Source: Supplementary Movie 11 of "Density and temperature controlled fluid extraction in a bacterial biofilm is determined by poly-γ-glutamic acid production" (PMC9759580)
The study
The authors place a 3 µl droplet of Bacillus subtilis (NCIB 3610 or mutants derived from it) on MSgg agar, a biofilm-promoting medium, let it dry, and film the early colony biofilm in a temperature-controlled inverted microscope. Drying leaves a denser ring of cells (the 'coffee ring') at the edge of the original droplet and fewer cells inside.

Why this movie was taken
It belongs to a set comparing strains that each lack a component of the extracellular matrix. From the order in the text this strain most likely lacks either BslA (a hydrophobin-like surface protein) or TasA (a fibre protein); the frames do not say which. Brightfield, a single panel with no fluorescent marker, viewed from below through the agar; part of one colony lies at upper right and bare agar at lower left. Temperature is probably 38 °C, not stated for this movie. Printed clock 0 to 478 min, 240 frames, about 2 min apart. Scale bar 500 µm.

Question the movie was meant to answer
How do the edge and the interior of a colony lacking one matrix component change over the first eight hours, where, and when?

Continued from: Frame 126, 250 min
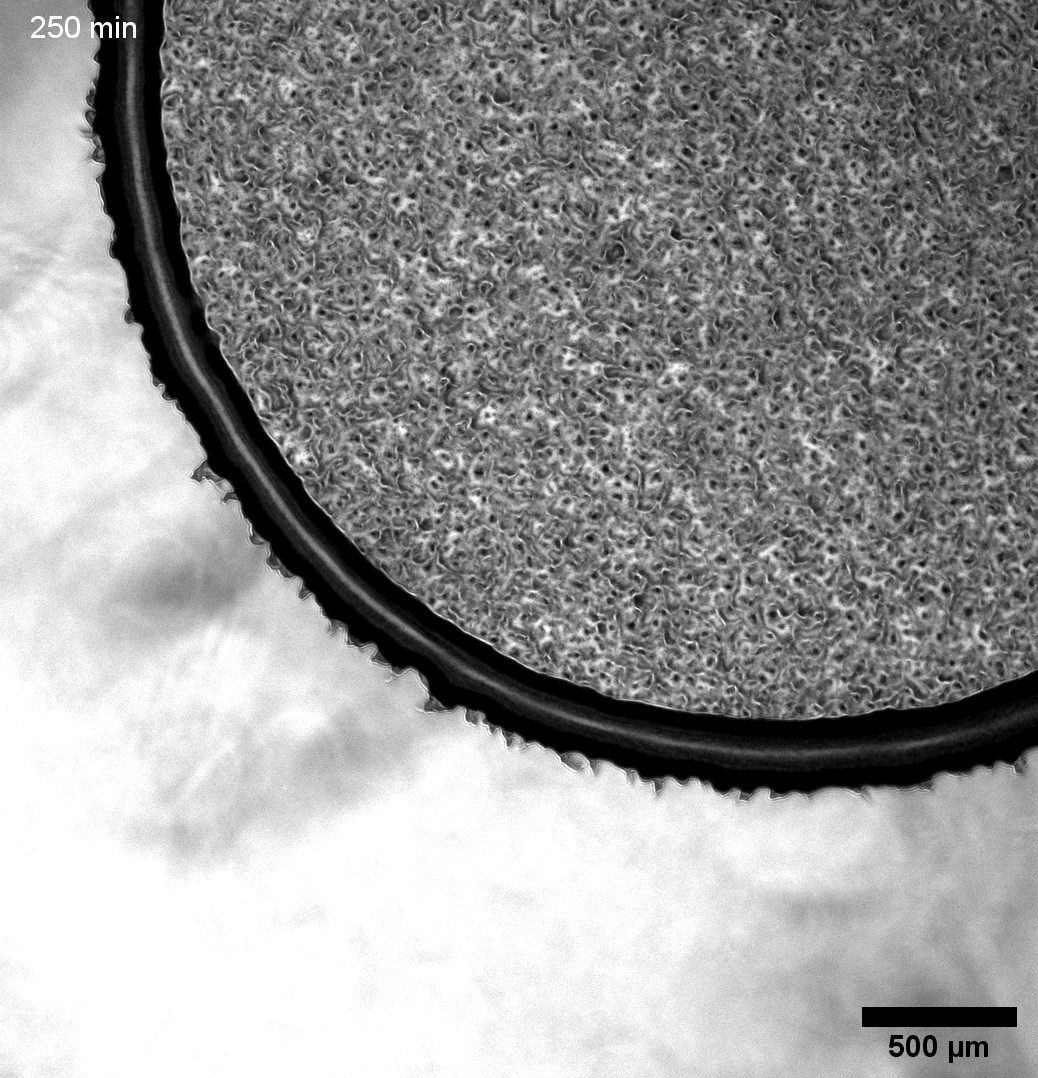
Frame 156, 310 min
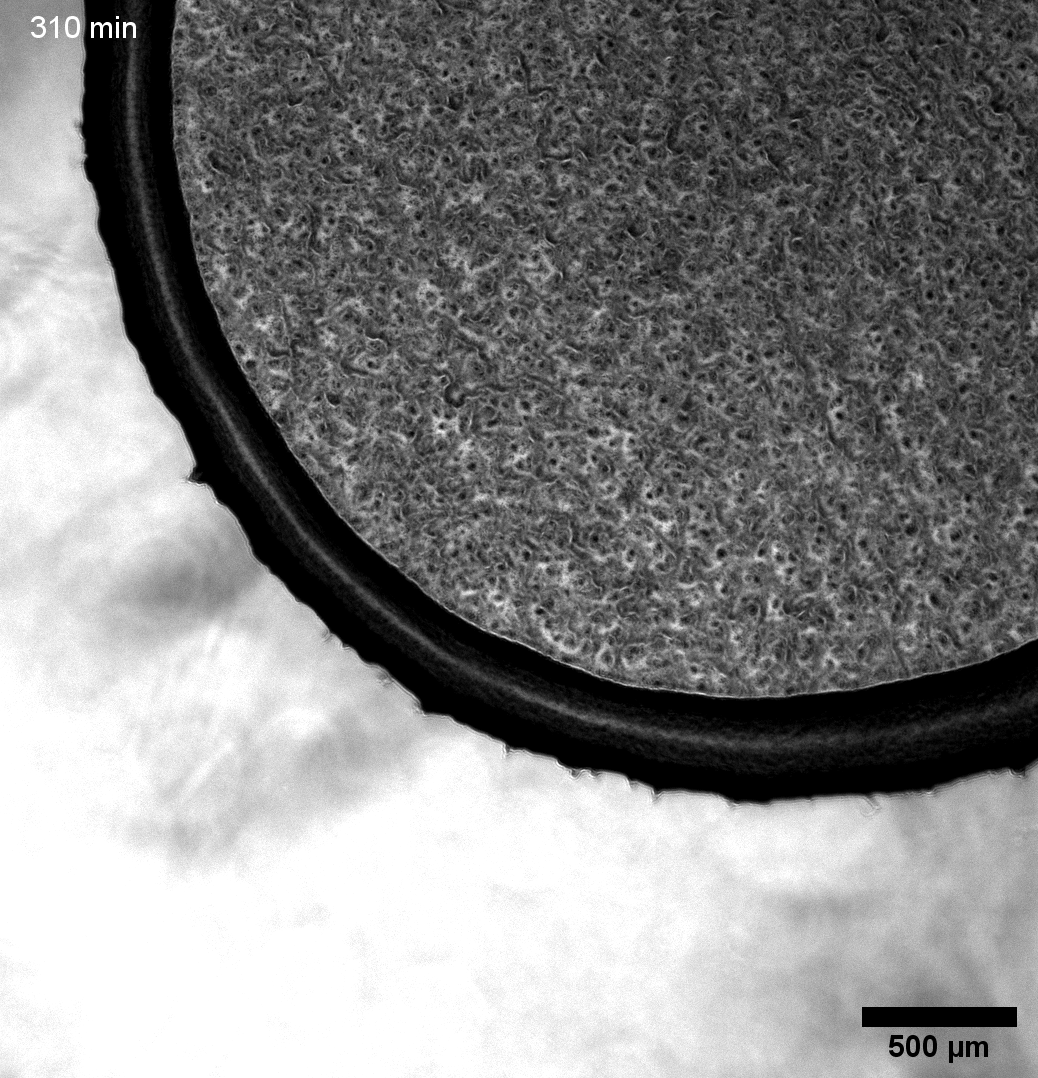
The rim cells keep enlarging the ridge on both sides. It widens to about 290 µm, its inner and outer flanks each advancing roughly 30–40 µm. The inward growth is quick until about 295 min and then nearly stops, while the outer flank keeps a steadier pace. Growth, stacking and osmotic water uptake probably all contribute. Inward, the ridge spreads over a wet cell mat; outward, it must wet fresh agar, yet neither side clearly leads. Part of the inner shift could be a changing slope rather than cell movement.

The tooth tips gain only about 15–30 µm; the ridge fills the notches between them, leaving a smoother outline with a few short spikes. This supports the 250 min view that teeth do not lead expansion, and still shows no swarming. The ridge's central line dims and turns diffuse and grainy, as expected if its crest thickens and scatters more light.

The interior darkens from about 290 min, most toward the centre, while its curls blur into a finer, overlapping texture. Its cells are probably still adding biomass, now without clear layer-filling waves.

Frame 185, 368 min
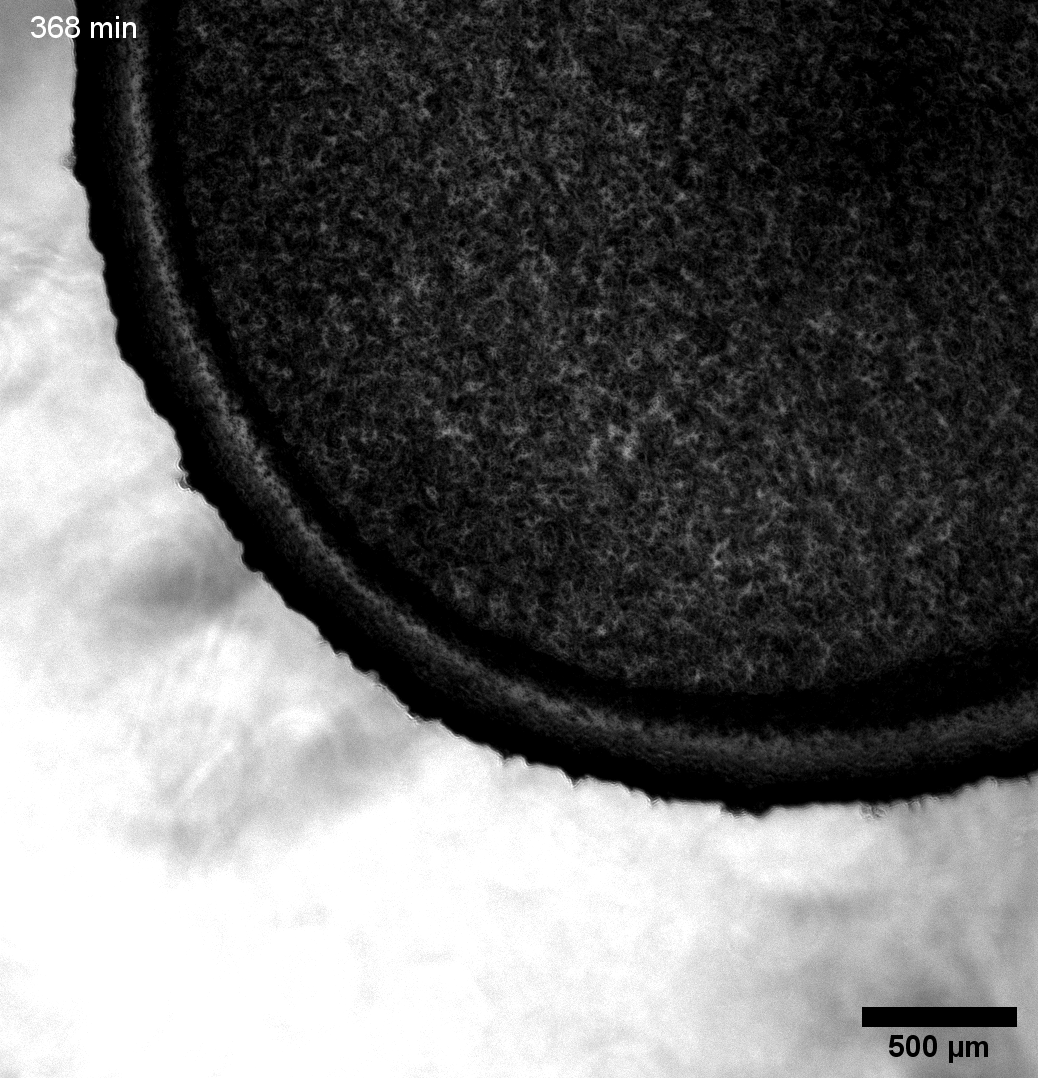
The interior cells now appear to be thickening their mat faster than the rim is widening, so the colony is probably evening out in height. The interior darkens steadily, most deeply at the centre and, by 368 min, in a belt just inside the ridge, as expected if more stacked cells scatter light. Its dark spots fade by about 340 min and leave a fine, hazy mesh, so the remaining gaps are probably filled or buried.

The ridge's inner border is almost still until about 350 min, then blurs. The crest, after dimming until about 335 min, brightens and broadens into a grainy band by 360–370 min, and its grain rearranges more within 10 min than before or after, so the crest is being remodelled then. A rising interior would soften the inner slope, and a flatter crest would transmit more light. This brightening weakens my 310 min idea that dimming simply meant a thicker crest; surface shape matters too.

The outer edge gains only about 25–40 µm, roughly 0.5 µm/min. It absorbs most spikes by about 330 min, after which low, rounded lobes begin to stand out again. Expansion therefore remains slow, without a swarming front, even as the colony thickens despite its missing matrix component.

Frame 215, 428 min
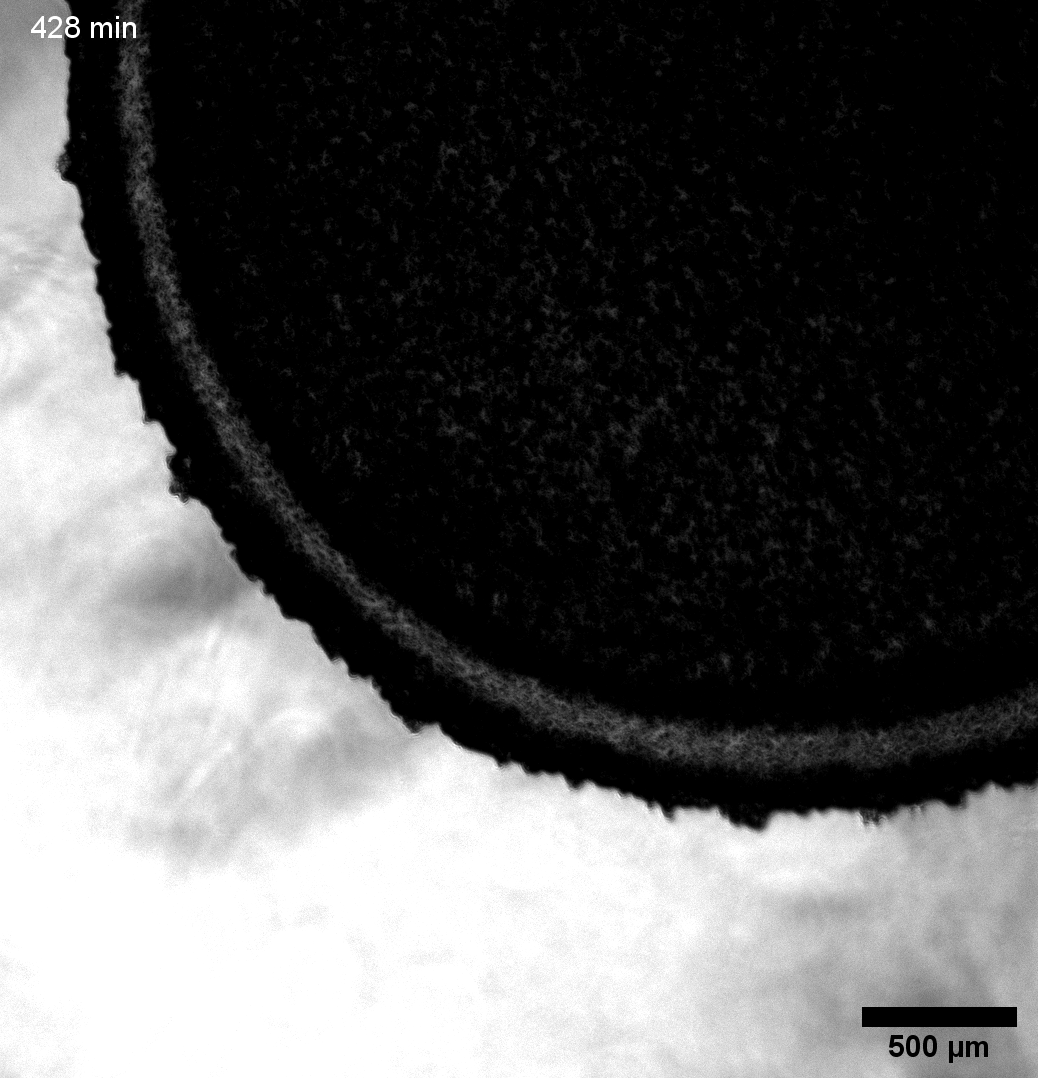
The interior cells are probably still stacking, and their mat has become almost opaque while the agar outside keeps its brightness. Darkening is steady and deepest toward the centre and just inside the ridge, reducing the mesh to scattered light-transmitting specks by 428 min. Several specks dim in place, which suggests crowded cells burying thin spots rather than flowing. A rougher surface deflecting light could add to this, and because most of the mat now reads black, further thickening may go unseen.

The ridge crest brightens until about 395 min, then dims into a fibrous mesh, perhaps tangled chains. Mesh features persist from one frame to the next and largely over 10 min, so the crest is not churning like a pool of swimming cells. It stays clearer than the interior, so darkness cannot simply rank height: the crest may be flatter, or looser and more hydrated.

The rim advances only about 15–35 µm, but some teeth gain 40 µm or more and its outline becomes jagged again. The smoothing seen near 330 min was therefore temporary; cells probably push out unevenly where they wet or grip the agar differently. There is still no swarming front.

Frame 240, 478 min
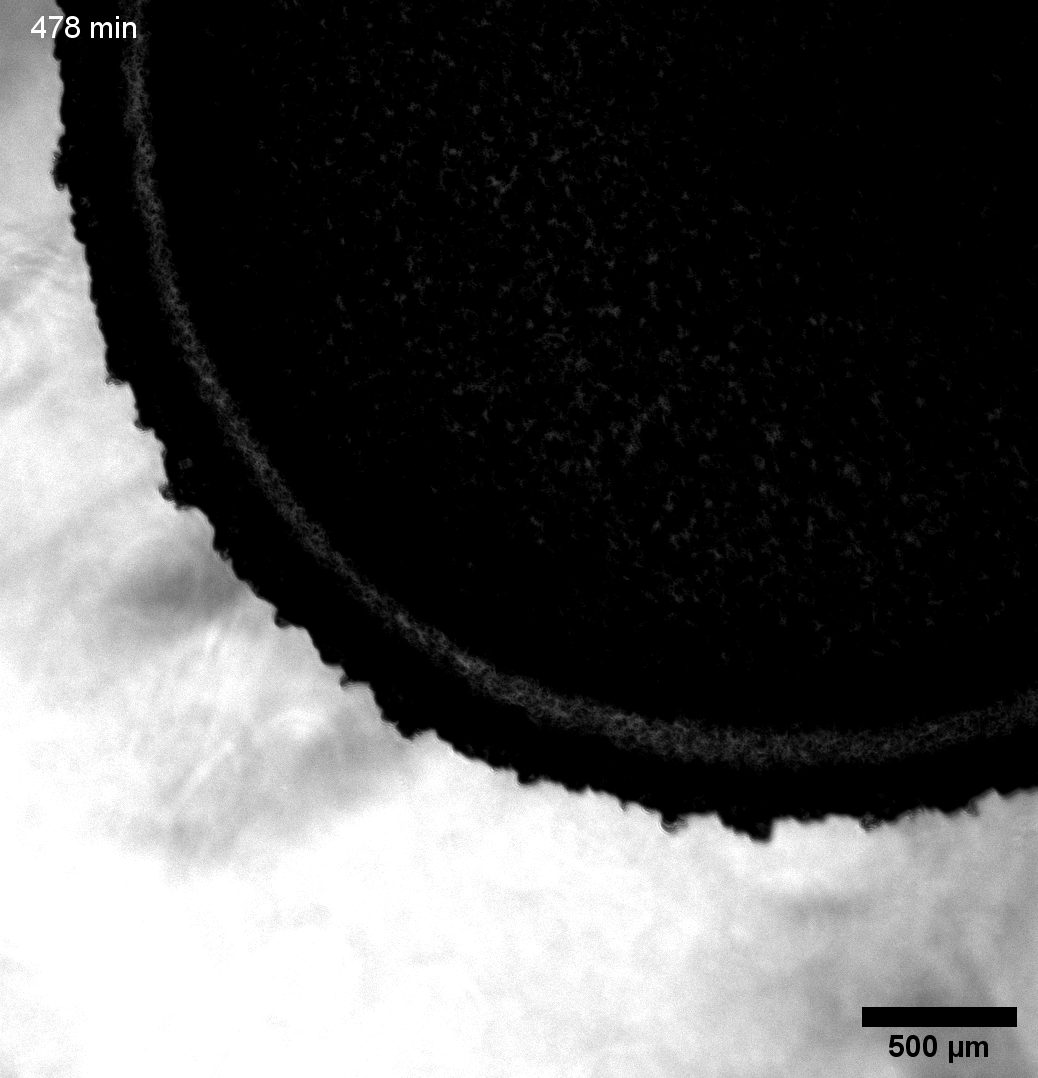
The rim cells are still pushing outward slowly while the colony behind them probably thickens. The edge gains about 20–45 µm in 50 min, below 1 µm/min, with most of the same teeth carried forward and no swarming front. A small light-transmitting pocket behind one tooth stays in place as the margin moves past it, which suggests the outermost cells advance while those behind remain anchored, unless the pocket is a mark in the agar.

The translucent crest narrows and dims, chiefly from its outer side, so the dark outer flank widens from roughly 170 to 220 µm. Cells there are probably stacking, or the slope is lengthening. Inside the ridge, specks vanish to leave a nearly opaque belt.

Farther in, specks fade until about 455–460 min, partly in one abrupt step at 440 min that the bare agar shares and is therefore lighting. They then return faintly but steadily to 478 min while the agar does not brighten, so this change belongs to the colony. It qualifies my 428 min burial idea: surface relief or hydration may also control brightness. Expansion thus persists to eight hours without the missing component, but wild type is needed to show what it alters.

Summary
Bacillus subtilis* left by a dried droplet grows as a surface-bound population. Dividing cells thicken it, while secreted polymers, perhaps including poly-γ-glutamate, which swells colonies in other work (PMC12934947, a preprint), can draw in water. Until about 70 min the cells stayed within the droplet footprint while the coffee ring darkened and the interior mat coarsened into a network. Between 100 and 180 min the interior reorganised twice, starting midway between rim and centre, probably as cells filled successive layers. The rim became serrated from about 120 min and carried irregular teeth by 190 min. Rim cells then built a rounded ridge that widened on both sides (200–310 min), while the interior darkened from about 290 min and was nearly opaque by 428–478 min, as expected from stacked cells. After an early drift of the whole field by about 25 µm, the outer edge advanced roughly 200–250 µm. It was fastest, just under 1 µm/min on average, at about 160–175 min and about 0.5 µm/min after 310 min, so slow growth and swelling explain expansion better than swarming. Growth and water uptake cannot be separated in brightfield.

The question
The movie answers where and when this colony changes, but not what the missing component does, so the answer is partial. The interior reorganises first, without edge advance (0 versus 70 min); the rim then roughens and moves outward (190 min), a broad ridge forms, and both regions darken and probably thicken (368 and 478 min). The cells show no swarming front and no large wrinkles by eight hours, so losing this component neither stops expansion nor, apparently, prevents thickening. Two sister movies (1 and 10), whose strains I could not confirm, also form teeth and then a ridge, so neither is peculiar to this strain. They differ later: their interiors smooth into broad, blurred relief and the ridge merges with the interior or breaks up by about 350–370 min, and their edges then exceed 1 µm/min, reaching about 2 µm/min in Movie 10. Here the ridge crest stays distinct and the edge stays near 0.5 µm/min. Whether the missing component causes that needs named strains at one temperature. The dark interior hides late changes.

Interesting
First, the translucent crest at 368 and 478 min still lies over the original coffee ring. The founding deposit may fix where the ridge forms, with cells adding flanks on both sides. I am fairly sure of the position, less of the cause. Varying ring density and measuring height by confocal or profilometry would test it.

Second, the interior changes began midway between rim and centre, twice. Starting cell density or film thickness may set when each layer fills. I am moderately sure of the pattern and unsure of the mechanism; sparse fluorescent cells imaged in three dimensions would separate layering from dispersal or flooding.

Third, the smooth margin became toothed, smoothed partly by about 330 min, then roughened again by 478 min. Local wetting or adhesion may compete with surface tension and ridge swelling. I am confident of the shape change only; adding surfactant, varying agar stiffness and comparing surfactin, matrix and flagellar mutants would test this.

